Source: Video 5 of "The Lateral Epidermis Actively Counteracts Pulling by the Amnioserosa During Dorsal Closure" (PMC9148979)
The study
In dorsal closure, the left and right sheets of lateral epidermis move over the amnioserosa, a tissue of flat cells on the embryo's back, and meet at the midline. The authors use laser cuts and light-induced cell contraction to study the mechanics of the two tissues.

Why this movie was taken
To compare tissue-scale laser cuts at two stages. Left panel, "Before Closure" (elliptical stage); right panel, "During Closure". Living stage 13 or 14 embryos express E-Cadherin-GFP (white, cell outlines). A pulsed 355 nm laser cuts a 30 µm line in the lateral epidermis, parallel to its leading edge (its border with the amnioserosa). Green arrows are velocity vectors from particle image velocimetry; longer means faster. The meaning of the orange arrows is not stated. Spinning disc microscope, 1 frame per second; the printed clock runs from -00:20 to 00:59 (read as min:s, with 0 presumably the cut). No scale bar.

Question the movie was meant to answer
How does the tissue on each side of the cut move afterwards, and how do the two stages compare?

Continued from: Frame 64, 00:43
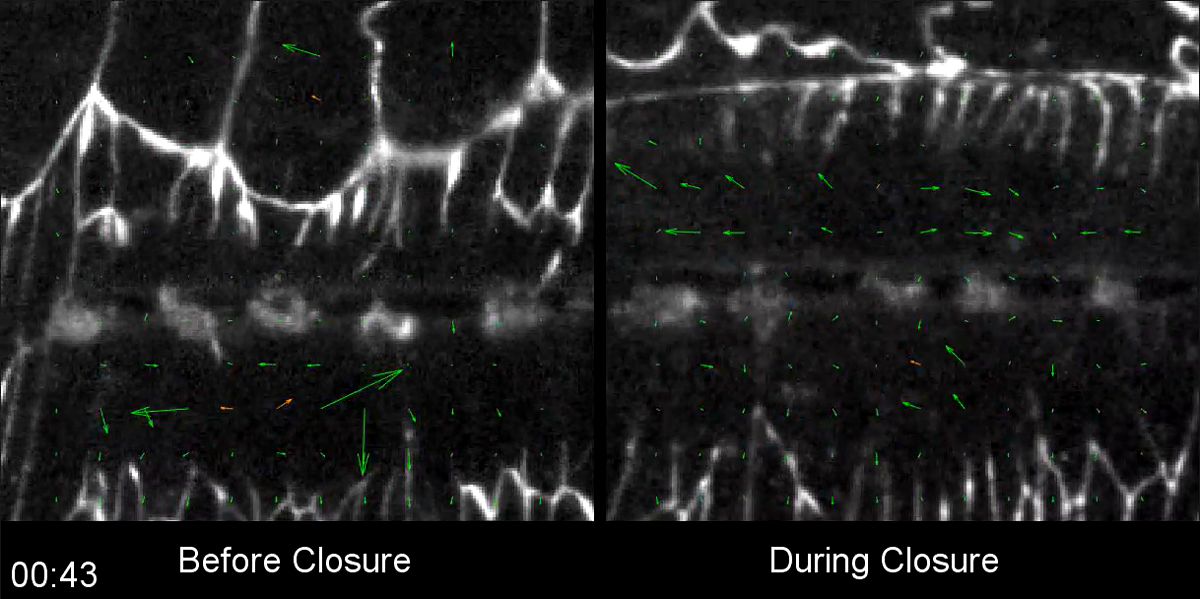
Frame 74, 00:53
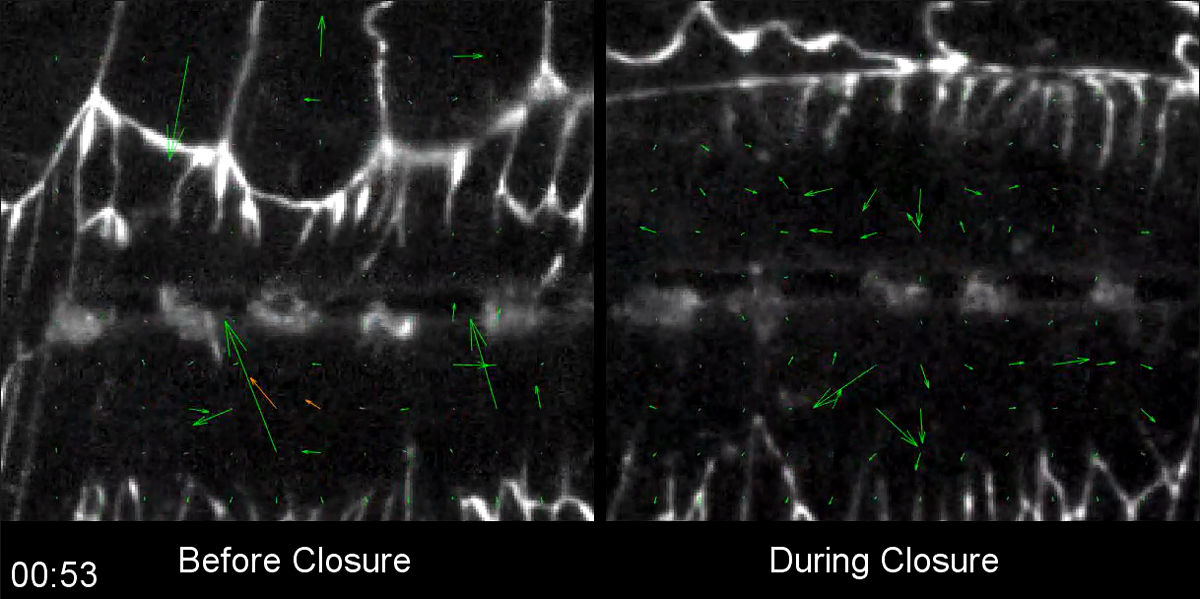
Both cut epidermises are still relaxing slowly nearly a minute after release, and the difference remains on the dorsal side. During closure, the leading edge creeps dorsally about half as far as the ventral stubs retract. Before closure, ventral stubs retract about as far on screen as during closure, yet the scalloped edge and its amnioserosa attachments show no net dorsal advance. At the flank, beside the uncut cells, the edge even slips ventrally. A dorsal margin that has stopped while the ventral one moves on favours restraint over drag, and the flank's slip points to pull through uncut epidermis, though a stiffer amnioserosa is not excluded.

The visible during-closure amnioserosa moves with the edge and its junctions neither unfold nor crumple further, so any shortening that takes up this movement now probably lies nearer the midline, out of view.

Both wounds keep widening without drawing inward. In other work, wounds in this epidermis first gape open and are later drawn closed by an actomyosin cable (PMC3994776), so this absence is expected. The long vectors in the junction-free bands still change direction from second to second and are not tissue flow.

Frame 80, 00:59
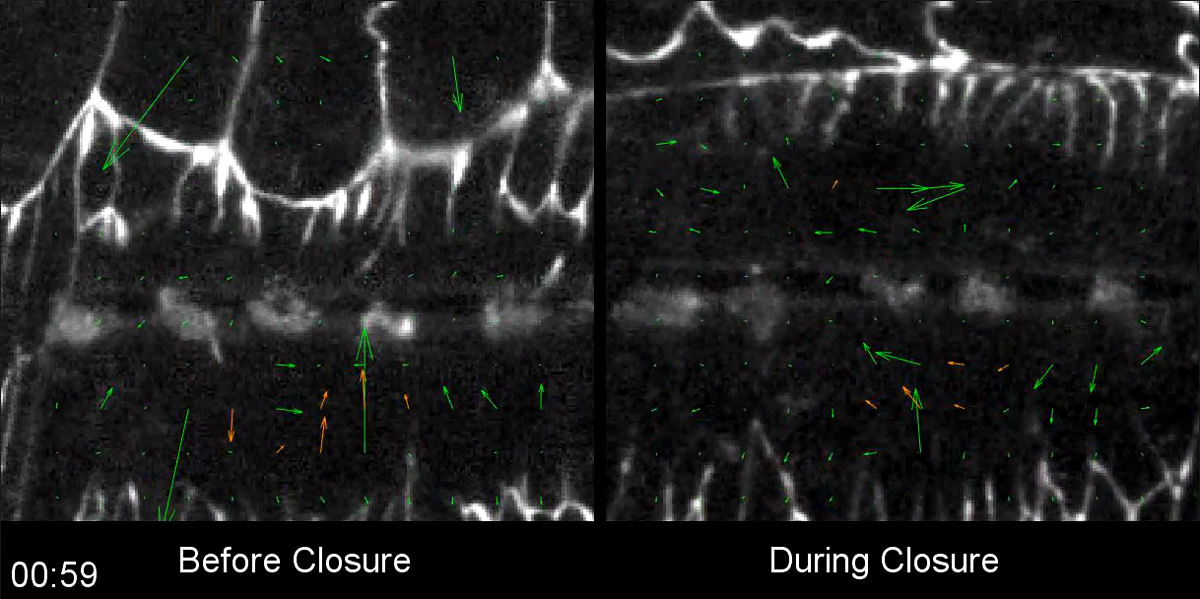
Both cut epidermises are still giving way slowly on their ventral side, so neither has reached a new force balance. Over these six seconds the ventral stubs retract at about the same slow pace as in the ten before, a few per cent of their speed just after the cut, while the laser damage between the margins stays put. The during-closure leading edge advances dorsally by a barely measurable amount, and the scalloped edge before closure stays put. Neither wound margin draws inward.

Over the whole minute, epidermis at both stages carried tension along its cells' long axes, since cutting across them opened a lasting gap. During closure, leading edge and amnioserosa recoiled far dorsally while ventral epidermis retracted. Before closure, ventral retraction was about as large, but the edge's middle advanced only about a quarter as far, much of it in the first seconds, probably because the amnioserosa yields less or uncut epidermis anchors the edge. One embryo per stage leaves that open.

The orange arrows often surround one long, erratic vector and share its direction in the junction-free band, which supports, without proving, my guess that they are interpolated.

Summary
In dorsal closure, contractile amnioserosa pulls dorsally on lateral epidermis that stretches and resists, with E-Cadherin junctions transmitting force. Neither tissue deformed visibly from -00:20 to the cuts at about 00:00 (before closure) and 00:01 (during closure); the before-closure field only slid ventrally as a whole by a fraction of a cell width. Severing epidermal cells across their long axes opened lasting gaps, so the epidermis carried dorsoventral tension at both stages.

During closure, leading edge and adjoining amnioserosa moved dorsally together, as fast as the ventral side retracted until about 00:13, then more slowly. The edge's ends lagged behind its middle, so it changed from sagging to bowing dorsally. Before closure, the edge jumped dorsally within the first second, paused, crept until about 00:33 and then nearly stopped. Its middle advanced modestly; the tallest peak jumped and partly fell back.

Ventral tissue was still creeping slowly at both stages at 00:59. Neither wound visibly closed, which is expected within a minute.

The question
Largely answered for direction and extent. At both stages the two margins move apart, fast then slow, slightly obliquely along the cells' slant, and ventral epidermis retracts by about the same distance. The stages differ dorsally: from -00:01 to 00:59 the middle of the edge moves about four times farther during closure than before closure. The difference is present from the first clear frame after each cut (00:01 before closure, 00:02 during), when ventral recoil is similar but the before-closure edge has moved less than half as far. Greater dorsal resistance before closure fits. The edge stopping while ventral tissue keeps creeping favours elastic restraint, but stiffness, drag and flank anchorage are not separated. The flash hides the first fraction of a second, unreliable vectors limit speed comparison, and there is one embryo per stage and no scale bar.

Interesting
1. During closure, amnioserosa junctions stay folded while the tissue moves with the edge, and the strip nearest the edge shortens somewhat in the first seconds. Apical cortex, rather than junctions, may carry the pull; in other work wiggly amnioserosa junctions are thought to be free of tension (PMC10775355). Moderately sure. Test: cut apical cortex and folded junctions separately, with myosin imaged, and compare recoil.

2. Before closure, scallops persist after the epidermis is severed, and one angular trough becomes a smooth arc already by 00:01. Amnioserosa attachments may hold the edge's shape against a still-weak cable, since a dominant cable should straighten it. Fairly sure of the shape, unsure of the cause. Test: cut one attachment or the cable between two, and measure curvature alongside myosin.

3. Before closure, the edge beside uncut epidermis at one flank descends ventrally, mostly after 00:23, while its middle has risen. Intact flank cells may transmit the ventral tissue's retraction to the edge, supporting anchorage. Moderately sure; rotation could contribute. Test: lengthen the cut or sever the flank cells, and see whether the dorsal margin moves farther.

